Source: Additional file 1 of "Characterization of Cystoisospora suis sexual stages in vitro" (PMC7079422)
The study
The authors grow the pig coccidian parasite Cystoisospora suis (strain Wien 1) in cultured porcine intestinal epithelial cells (IPEC-1) infected with sporozoites and kept at 40 °C. They describe its sexual stages by light and electron microscopy and measure transcription of stage-related genes over days of cultivation.

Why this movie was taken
It is part of the light-microscopy description of the sexual stages. It is a single greyscale panel of transmitted light, with no fluorescent marker and no stain mentioned. According to the caption, the field holds free microgametes (male), a gamont with microgametes inside, and a macrogamete (female). The caption calls this gamont a macrogamont, but the text describes microgametes inside microgamonts, so the term may be a slip. No labels show which object is which; host cells or debris may also be present. The caption says real time; no clock, scale bar, frame interval or day of cultivation is given. Micrographs in the study were taken at 400× or 600×.

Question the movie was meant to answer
What do the sexual stages look like in live culture, how are they placed relative to each other, and what, if anything, do they do over the recording?

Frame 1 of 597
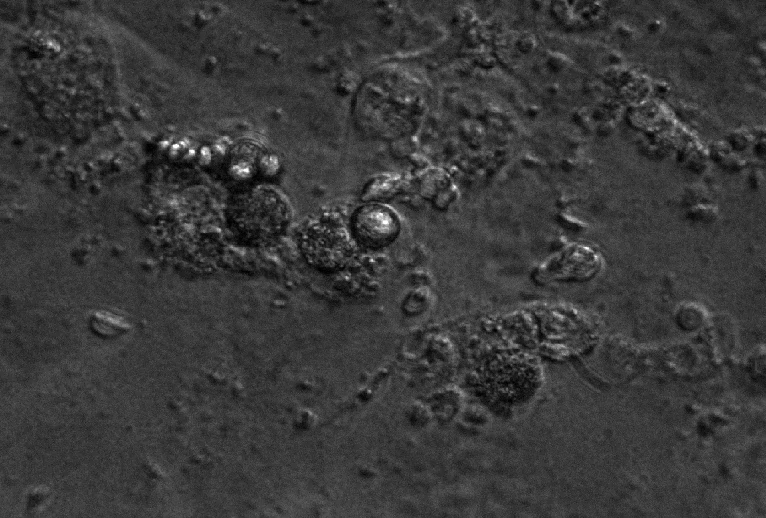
Cystoisospora suis is near the end of its growth in the epithelial culture, where asexual multiplication gives way to sex. In coccidia generally, merozoites become gamonts. A microgamont divides its nucleus repeatedly and buds off many small flagellated microgametes, whereas a macrogamont grows into a single large macrogamete packed with reserves and wall-forming material. A microgamete must swim to a macrogamete and fuse with it, and the zygote then walls itself into an oocyst. The recording can test whether male cells move, and whether they reach a female.

The epithelial layer looks heavily damaged, probably from parasite exit and general deterioration. Granular round bodies lie in both cell clusters, their texture fitting the stored reserves of macrogametes. In the lower cluster one sits beside a compartment of elongated bodies, which could be a gamont or a meront with merozoites; curved strands leave its end. In the upper-left cluster a granular body is edged with small beads and touches a smooth refractile sphere, with a patch of small short bodies below them. In this parasite, microgametes have been seen circling a residual body (PMC3702598), so this second group is also a candidate microgamont. Free spindle-shaped bodies, about two-thirds as long as a granular body is wide, fit merozoites better than microgametes, which are small round cells with two opposing flagella (PMC8993856). The pear-shaped cell is unidentified. One frame cannot show motility.

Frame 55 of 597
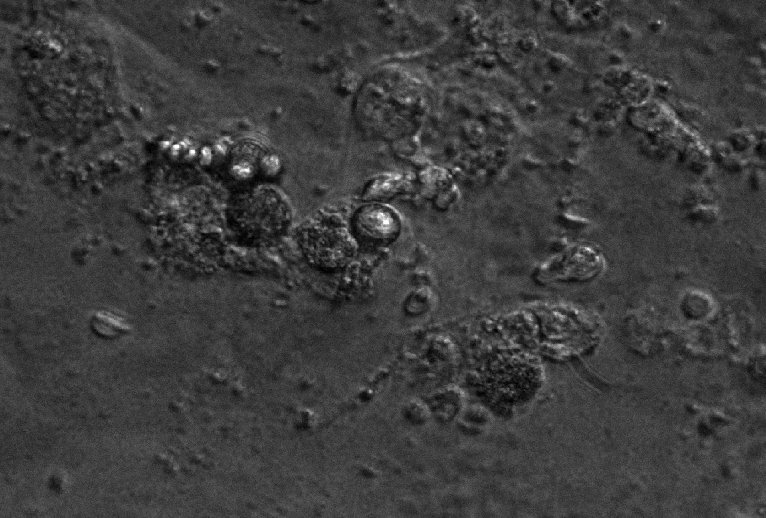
The liveliest spot in the culture lies in the upper-left cluster, where many small short bodies below the granular body and refractile sphere shift and rearrange from frame to frame without leaving. The beads along the granular body's upper edge flicker in the same way. Microgametes working around a residual body or against a female would look like this, but so would loosely held granules shaken by thermal motion, because isolated small particles nearby jiggle by similar steps. The granular body and sphere themselves stay still.

The lower group is quiet: the putative macrogamete and the compartment of elongated bodies keep their arrangement, and the curved strands show no beat, so host-cell processes or immotile filaments fit them better than working flagella. The spindle-shaped body at the far left rocks briefly toward oblique and back without travelling.

The medium carries loose material up and right. Broad, out-of-focus masses sweep across early on. The pale membranous remnant beside the compartment loses its visible link to the cluster and drifts off with its round body, probably as part of a lysed host cell.

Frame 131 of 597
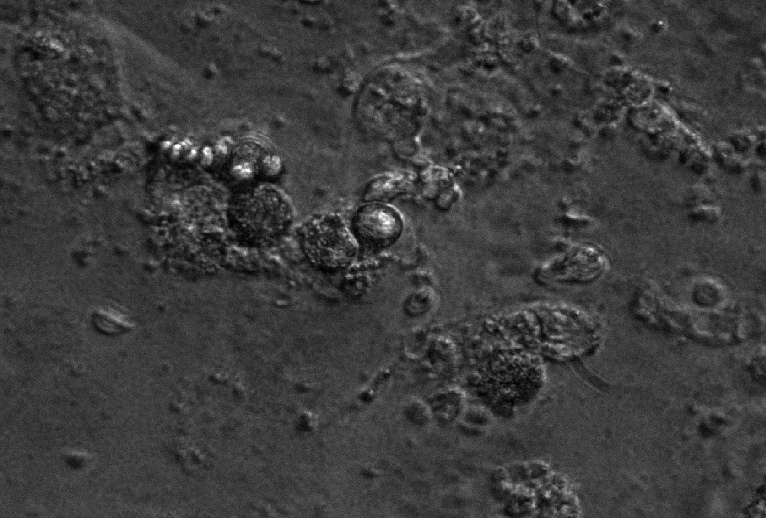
The small bodies in the upper-left cluster keep rearranging, and late in this interval they sort into a short chain under the refractile sphere and a rounded knot below it. They remain next to the granular body, as microgametes held near their residual body or a female might, or as tethered granules jiggling thermally. None is seen to swim away.

Passive transport accounts for the longer journeys. Blurred rings and patches cross repeatedly up and right, and a granular clump enters from below the lower cluster on a similar heading but far more slowly. A small body at the lower left and the membranous remnant with its round body creep the same way. Faster medium above the cell layer and slower medium near it would explain these different rates. The clump is probably a detached, degenerating host cell or aggregated debris; no parasite stage can be made out within it.

The remnant's near end curls into a compact fold, as expected of a flexible, weakly anchored membrane. The spindle-shaped bodies and pear-shaped cell stay put. In the lower group the elongated bodies keep their arrangement and the strands show no beat.

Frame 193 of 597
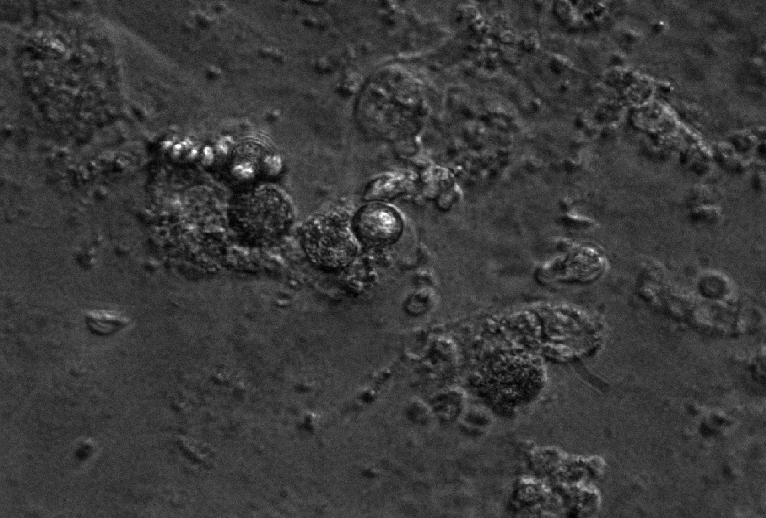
The small bodies beside the granular body in the upper-left cluster go on churning, the knot and chain loosening into an open mesh below the refractile sphere. The activity stays in the same place, so it could be attached microgametes or loosely tethered granules; no body leaves and the granular body keeps its form.

The spindle-shaped body at the far left rotates gradually, from oblique to nearly level, and sharpens to a tapered, boat-like profile. It hardly travels, and its slight shift is opposite to the drift. It may be a merozoite twisting in place, as coccidian zoites can, but a passive roll around a loose attachment would look much the same.

The granular clump moves up and right, then stalls, while the membranous remnant barely advances. The medium itself has not stopped: near the end, ring-like, out-of-focus bodies rush past on an up-and-right course. The clump is therefore probably caught locally or lies in slow medium near the cells. The putative macrogamete and neighbouring compartment in the lower cluster are unchanged, and the strands keep their curve.

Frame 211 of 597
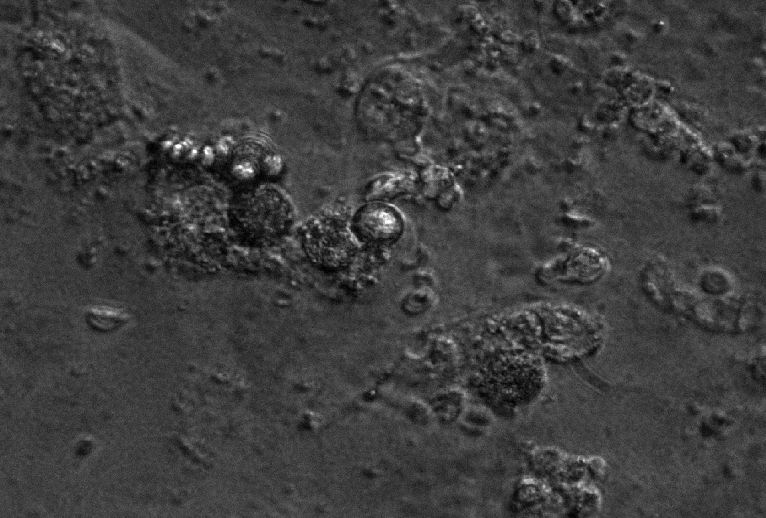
Another out-of-focus body crosses the open space, and flow explains it better than swimming. It appears at the lower edge as a soft, curved double band and sweeps up and right to the beaded strand beside the lower cluster within about a dozen frames. Its course is nearly straight and steady, and ring-like blurs crossed on almost the same heading just before it. A microgamete swimming by itself would be expected to vary its path. The granular clump barely moves meanwhile, so the band probably rides in faster medium well above the cell layer. No cell body or flagella resolve in it.

The small bodies below the granular body and refractile sphere in the upper-left cluster keep rearranging, unlike anything in the lower group. This persistent, localised activity is a better candidate for living microgametes than the passing band, although thermal jiggling of tethered granules remains possible.

The spindle-shaped body that had turned now holds its orientation. The putative macrogamete stays in place, and the compartment of elongated bodies shows no release.

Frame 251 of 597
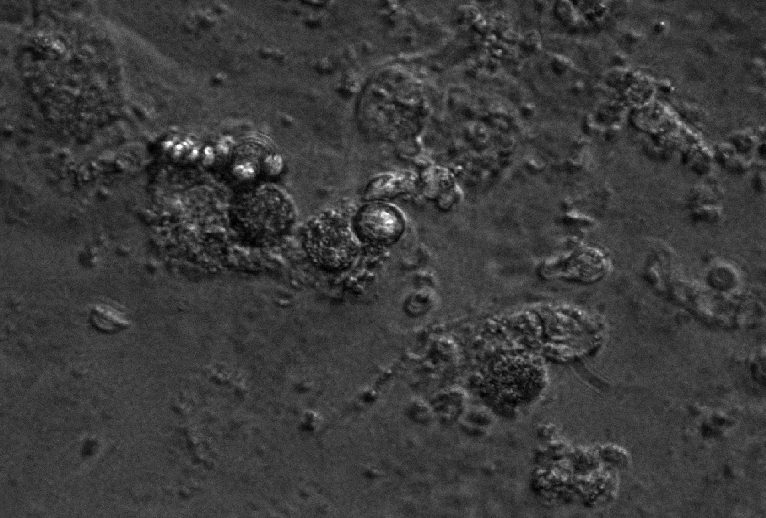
The fast body does not stop at the lower cluster but is carried straight past. Its banded blur continues up and right between the two clusters, crosses beside the pear-shaped cell and leaves near the upper edge by about frame 240. It keeps its speed and heading and attaches to nothing, as suspended debris in the medium would, which leaves little support for a microgamete. Further diffuse shapes follow the same direction.

The granular clump resumes its drift up and right, exposing a ragged, lobed edge as a loose mass of cell debris would. The membranous remnant's round body creeps the same way. The spindle-shaped body tips back toward oblique and edges rightward, now with the flow, so passive rocking on a loose attachment is more likely than active twisting.

The small bodies beside the granular body in the upper-left cluster keep shifting in place, a localised activity that flow does not sweep away. The pear-shaped cell alters its internal outline, probably by turning slightly. In the lower group the elongated bodies and strands hold, with no sign of microgamete release or fertilisation.

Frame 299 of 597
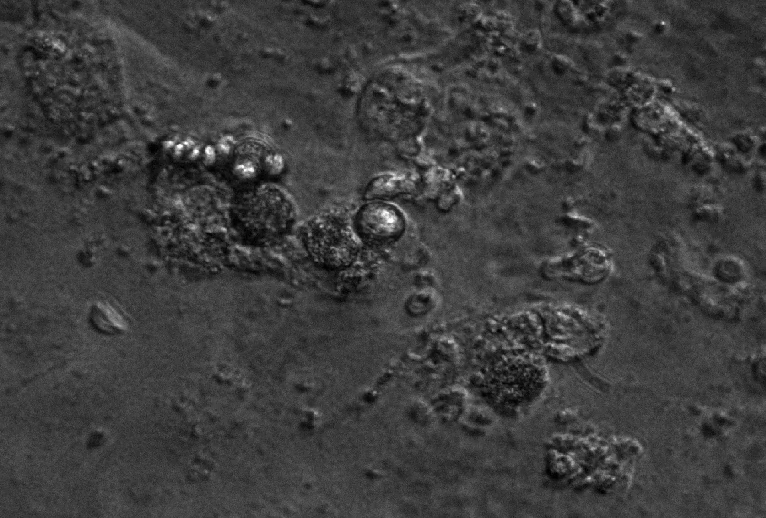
The small bodies in the upper-left cluster stay active against the granular body and refractile sphere, while medium flow still does the long-range moving. They shift continually but remain in the same patch, as attached microgametes or tethered granules might. No swimming path or release is resolved.

The granular clump drifts right and slightly up below the putative macrogamete, and broad diffuse shapes cross more quickly on a similar course. The small body at the lower left and the membranous remnant creep the same way by smaller amounts, as expected if they are tethered or sit in slower medium near the substrate. A small satellite at the clump's upper edge now stands more clearly apart, so this probable host-cell debris is turning or loosening.

The spindle-shaped body tilts steadily further toward oblique while barely travelling, fitting a passively rolling, loosely attached zoite, though weak twisting cannot be excluded. The pear-shaped cell stays anchored but its neck swings toward level and a rounded interior becomes clearer, probably because the cell is turning. The putative macrogamete, compartment and curved strands show no beat, release or fertilisation.

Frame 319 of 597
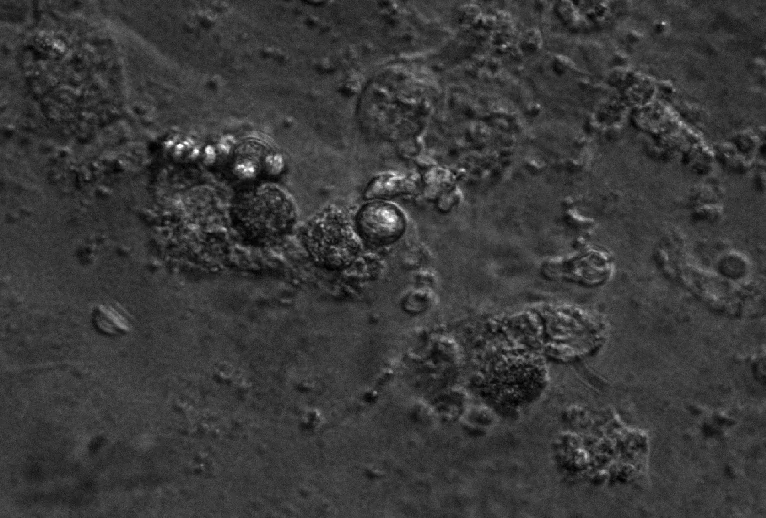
Several out-of-focus bodies now cross the open space in quick succession, all carried by the medium. The first appears beside the small body at the lower left and moves up and right. A curved, ring-like shape follows, passing below the putative macrogamete's cluster, and another diffuse shape enters at the lower left by the end. Their shared course, close to that of the slowly advancing granular clump, fits debris in faster medium above the cell layer, because drag near the substrate would slow lower material. None visibly attaches to a parasite stage.

The flow does not disperse the small moving bodies below the granular body and refractile sphere in the upper-left cluster, so they are probably held there.

The small crescent-shaped body above the pear-shaped cell tilts and looks more curved while staying in place. It could be a zoite or a tethered fragment rocking in the flow. The pear-shaped cell also turns a little further, its neck now level and its rounded interior plainer. The spindle-shaped body barely shifts. The neighbouring compartment keeps its elongated bodies and curved strands, with no release.

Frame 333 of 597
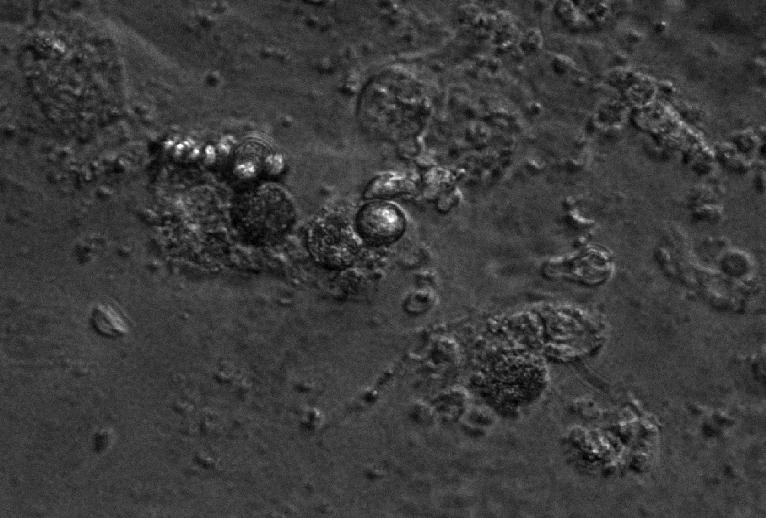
Medium flow carries another mass across the culture, strengthening the passive-transport reading. The diffuse shape that had just entered at the lower left spreads into a broad, soft patch, sweeps up and right past the spindle-shaped body, and fades near the upper-left cluster. The spindle-shaped body hardly moves as it passes, so the mass is probably cell debris suspended well above the substrate. It is too broad and ill-defined to support a single microgamete. Fainter shapes crossing between the clusters follow a similar course.

The granular clump moves much more slowly but turns, becoming more ragged as it nears the free ends of the curved strands. Apparent overlap there could be contact or just different depths; the strands show no beat. The small lower-left body tilts with little travel, consistent with loose tethering.

The putative macrogamete and the neighbouring compartment of elongated bodies stay in place, with no visible release or fertilisation.

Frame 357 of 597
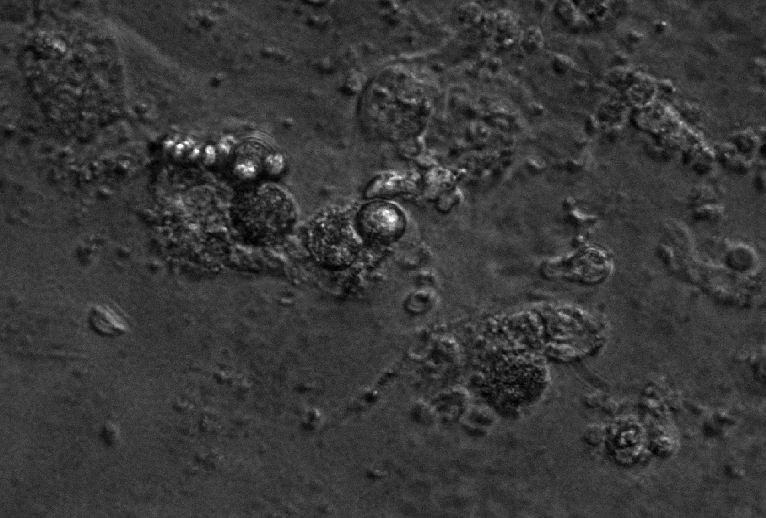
The granular clump keeps rolling in the slow medium flow, and its turning brings two rounded bodies into view. Its ragged mass resolves gradually into a compact, granular round body with a refractile centre and a smaller round one beside it. These could be shrunken epithelial cells, apoptotic fragments or detached parasite stages; nothing here identifies them.

The clump edges rightward and somewhat up, clear of the curved strands' free ends, while the strands keep their course instead of being pulled along. This argues against firm attachment and suggests the apparent overlap was mainly a difference in depth. They still show no beat.

Faster medium above still carries debris: the broad mass and a smaller ring-like blur ahead of it pass over the upper-left cluster and leave by about frame 346, after which the open space is quieter. The small bodies beside the granular body there go on shifting in place after the mass has passed, so that activity does not depend on the passing debris.

The spindle-shaped body rocks slightly toward level. The putative macrogamete and neighbouring compartment stay unchanged, without release or fertilisation.

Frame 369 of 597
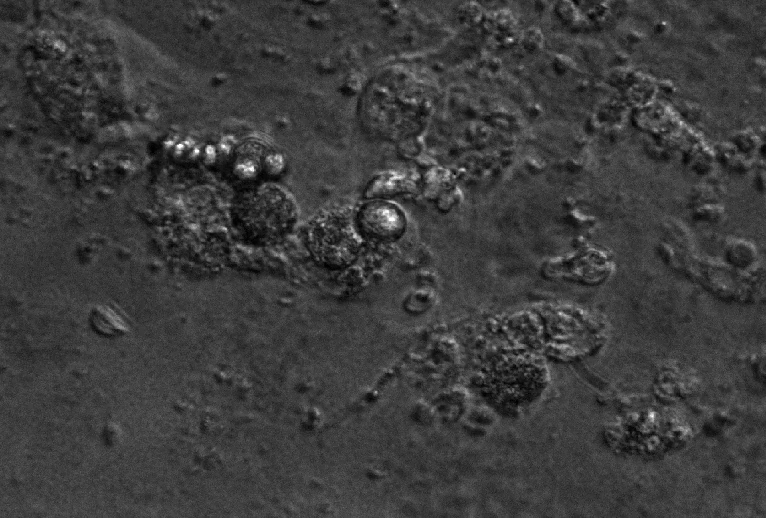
Medium flow carries another cell-sized body through the culture, too large and smooth in outline for a lone microgamete. It enters at the left edge, crosses above the spindle-shaped body and reaches the upper-left debris in under a dozen frames. Its broad, ring-like blur suggests a rounded cell or cell fragment well out of the focal plane, probably detached host material, although a detached parasite stage cannot be excluded. The spindle-shaped body hardly responds, again consistent with faster flow at another depth.

The granular clump keeps rolling. Its compact round body gives way to a flatter, lobed profile with bright granules, while a satellite stands apart above it. This loosely bound form favours a disintegrating cell aggregate over an intact gamont. The curved strands beside it look more distinct and slightly straighter toward their free ends, perhaps through focus or a gentle drag, but show no repeated beat.

The putative macrogamete and neighbouring compartment stay unchanged, with no microgamete release or fertilisation visible.

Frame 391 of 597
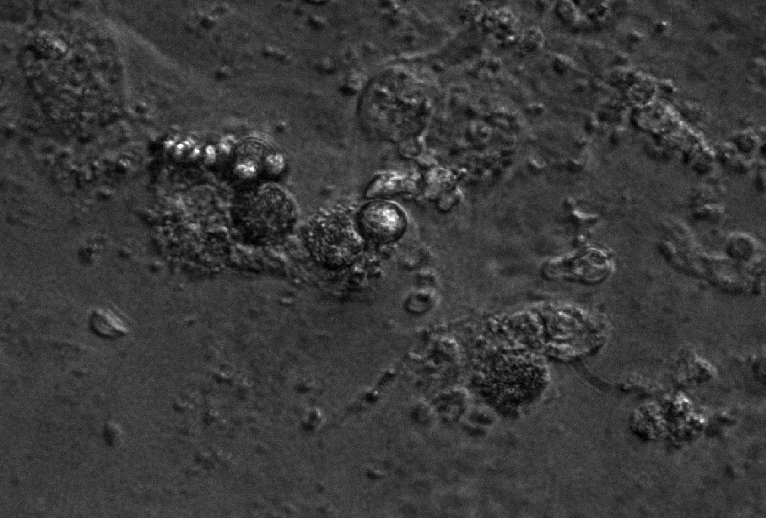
The granular clump keeps rolling in the medium flow, and its passage now suggests some contact with the curved strands. As it edges right and slightly up, it changes from a flat, lobed mass into two joined parts, one rounded and granular, the other compact and refractile. Loosely aggregated, dying host cells would turn this way, but a detached parasite stage remains possible.

Fine particles near the strands' free ends travel with the clump, as if linked to it by sticky debris. The strands appear to follow them for longer, then end short of them, with a small gap between. This tempers my earlier view that the overlap was mainly a difference in depth: brief adhesion and release is plausible, though a focus change could look similar. The strands bend slowly without a beat, so drag explains this better than flagellar activity.

The spindle-shaped body rocks slightly in place. The putative macrogamete and the compartment of elongated bodies are unchanged, with no visible microgamete release or fertilisation.

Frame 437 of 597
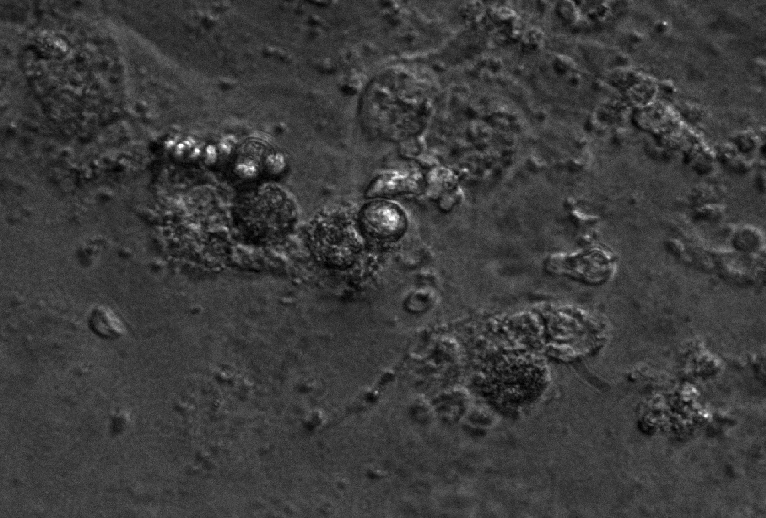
The granular clump loses speed, but the medium has not stopped. The clump edges right and up at first, then nearly stalls, while its two joined parts turn into one lobed mass with bright granules. It now creeps only about as far as the small lower-left body and the membranous remnant's round body. A small ring-like blur still enters below and moves steadily upward near the end, so the clump has probably settled into slower medium near the substrate or caught on something.

The fine debris separates from the curved strands early, and the gap then persists. This fits release of a weak adhesion, though a depth difference remains possible. The strands neither recoil noticeably nor beat afterward, supporting a passive process or filament over working flagella.

The spindle-shaped body rolls slightly to show a broader, oval face without travelling. The pear-shaped cell turns or tips again, its inner round body becoming more open. The small bodies beside the granular body in the upper-left cluster keep rearranging in place, still without a resolved swimmer. The putative macrogamete and compartment of elongated bodies hold steady, with no visible release or fertilisation.

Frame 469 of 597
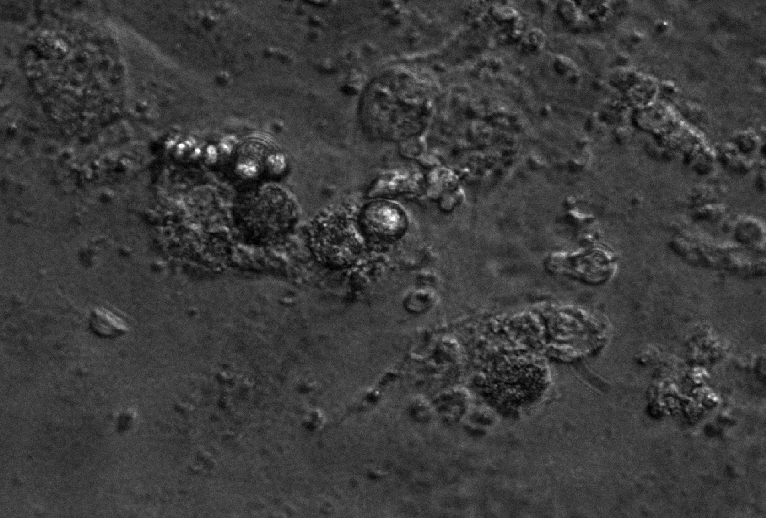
The medium flow persists, and the granular clump resumes its creep, so it was not firmly caught when it nearly stalled. It now moves more upward than rightward, as does the membranous remnant's round body, while the small lower-left body goes mainly right. The current near the cells is therefore probably uneven and diverted by local obstacles. Faster ring-like blurs still cross higher in the medium. As the clump rolls, its lobed mass opens into an irregular, notched profile, with satellites still travelling alongside. A loose aggregate of dying host cells would do this more readily than an intact gamont.

The spindle-shaped body rolls from its broad, oval face back toward level, with a tapered profile and a lengthwise ridge, while hardly travelling. Having shown a similar profile before, it seems to rock about a loose attachment; slow zoite twisting remains possible, but no gliding follows.

The small bodies beside the granular body in the upper-left cluster stay in motion at the same site. The curved strands keep their course without a beat. The putative macrogamete and compartment of elongated bodies are unchanged, with no visible microgamete release or fertilisation.

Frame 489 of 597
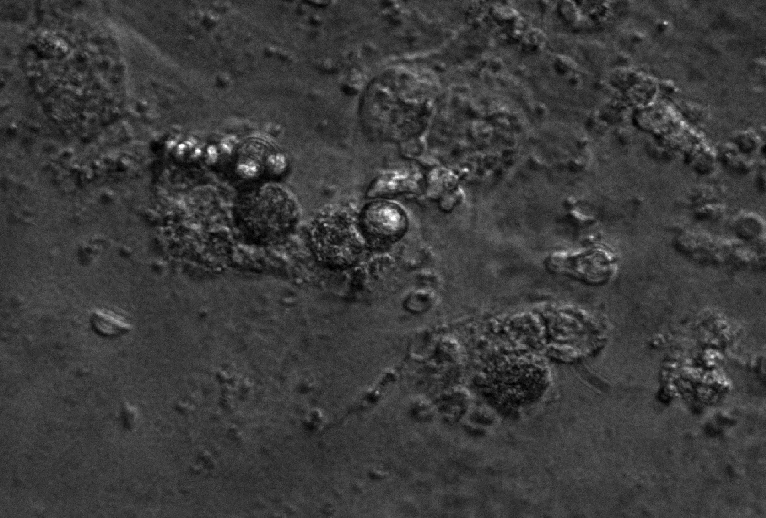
The medium keeps rolling the granular clump, and the only parasite-like bodies in constant motion are the small ones held beside the granular body and refractile sphere in the upper-left cluster. Their patch neither travels nor disperses, which fits microgametes still attached there or tethered granules shaken thermally.

The clump moves up and right, and its open, notched profile closes gradually into a more compact, rounded mass with bright granules along its upper side. Its satellites travel with it at nearly constant spacing, so the group probably shares a sticky, loose matrix, as aggregated remnants of dying host cells would. The returning rounded face also suggests that the earlier changes of shape were largely different views of one tumbling aggregate, not progressive breakup.

The membranous remnant's round body and the small lower-left body creep in the same general direction by less, again fitting weaker flow or tethering. The spindle-shaped body settles close to level, keeping its lengthwise ridge, without gliding. The curved strands show no beat. The putative macrogamete and compartment of elongated bodies are unchanged, with no visible microgamete release or fertilisation.

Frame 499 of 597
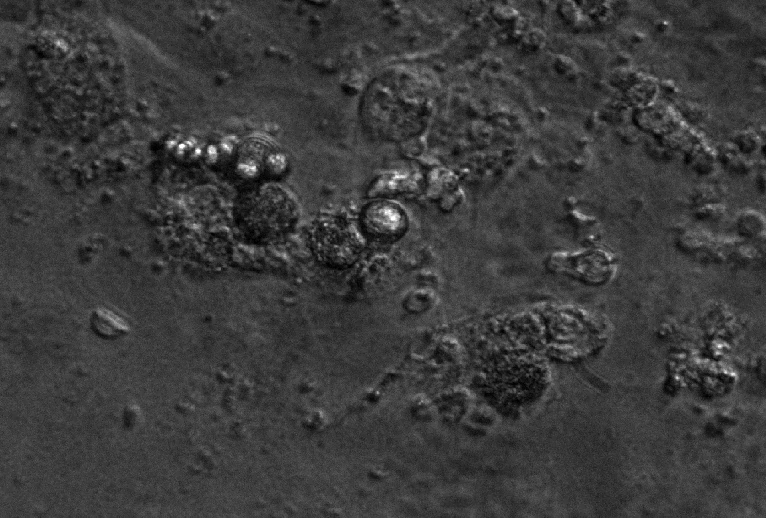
The medium flow goes on turning the granular clump, while the small bodies beside the granular body in the upper-left cluster keep rearranging at one place. They gather into a curved row close against that body, but no individual is seen to swim off.

The clump creeps up and right while its compact, rounded face gives way to a pinched profile: a lower lobed mass with refractile granules, joined by a narrower bright neck to a looser granular part above. The satellites keep their places around it, so this is probably another view of the same tumbling aggregate of dying host cells. A gentle loosening at the neck cannot be excluded.

The small lower-left body edges in the same direction and looks rounder, as a tethered particle tipping in the current would. The spindle-shaped body rolls slightly to show a broader face without travelling, continuing its rocking in place.

The putative macrogamete, the compartment of elongated bodies and the pear-shaped cell are unchanged. The curved strands still show no beat, and no microgamete release or fertilisation is visible.

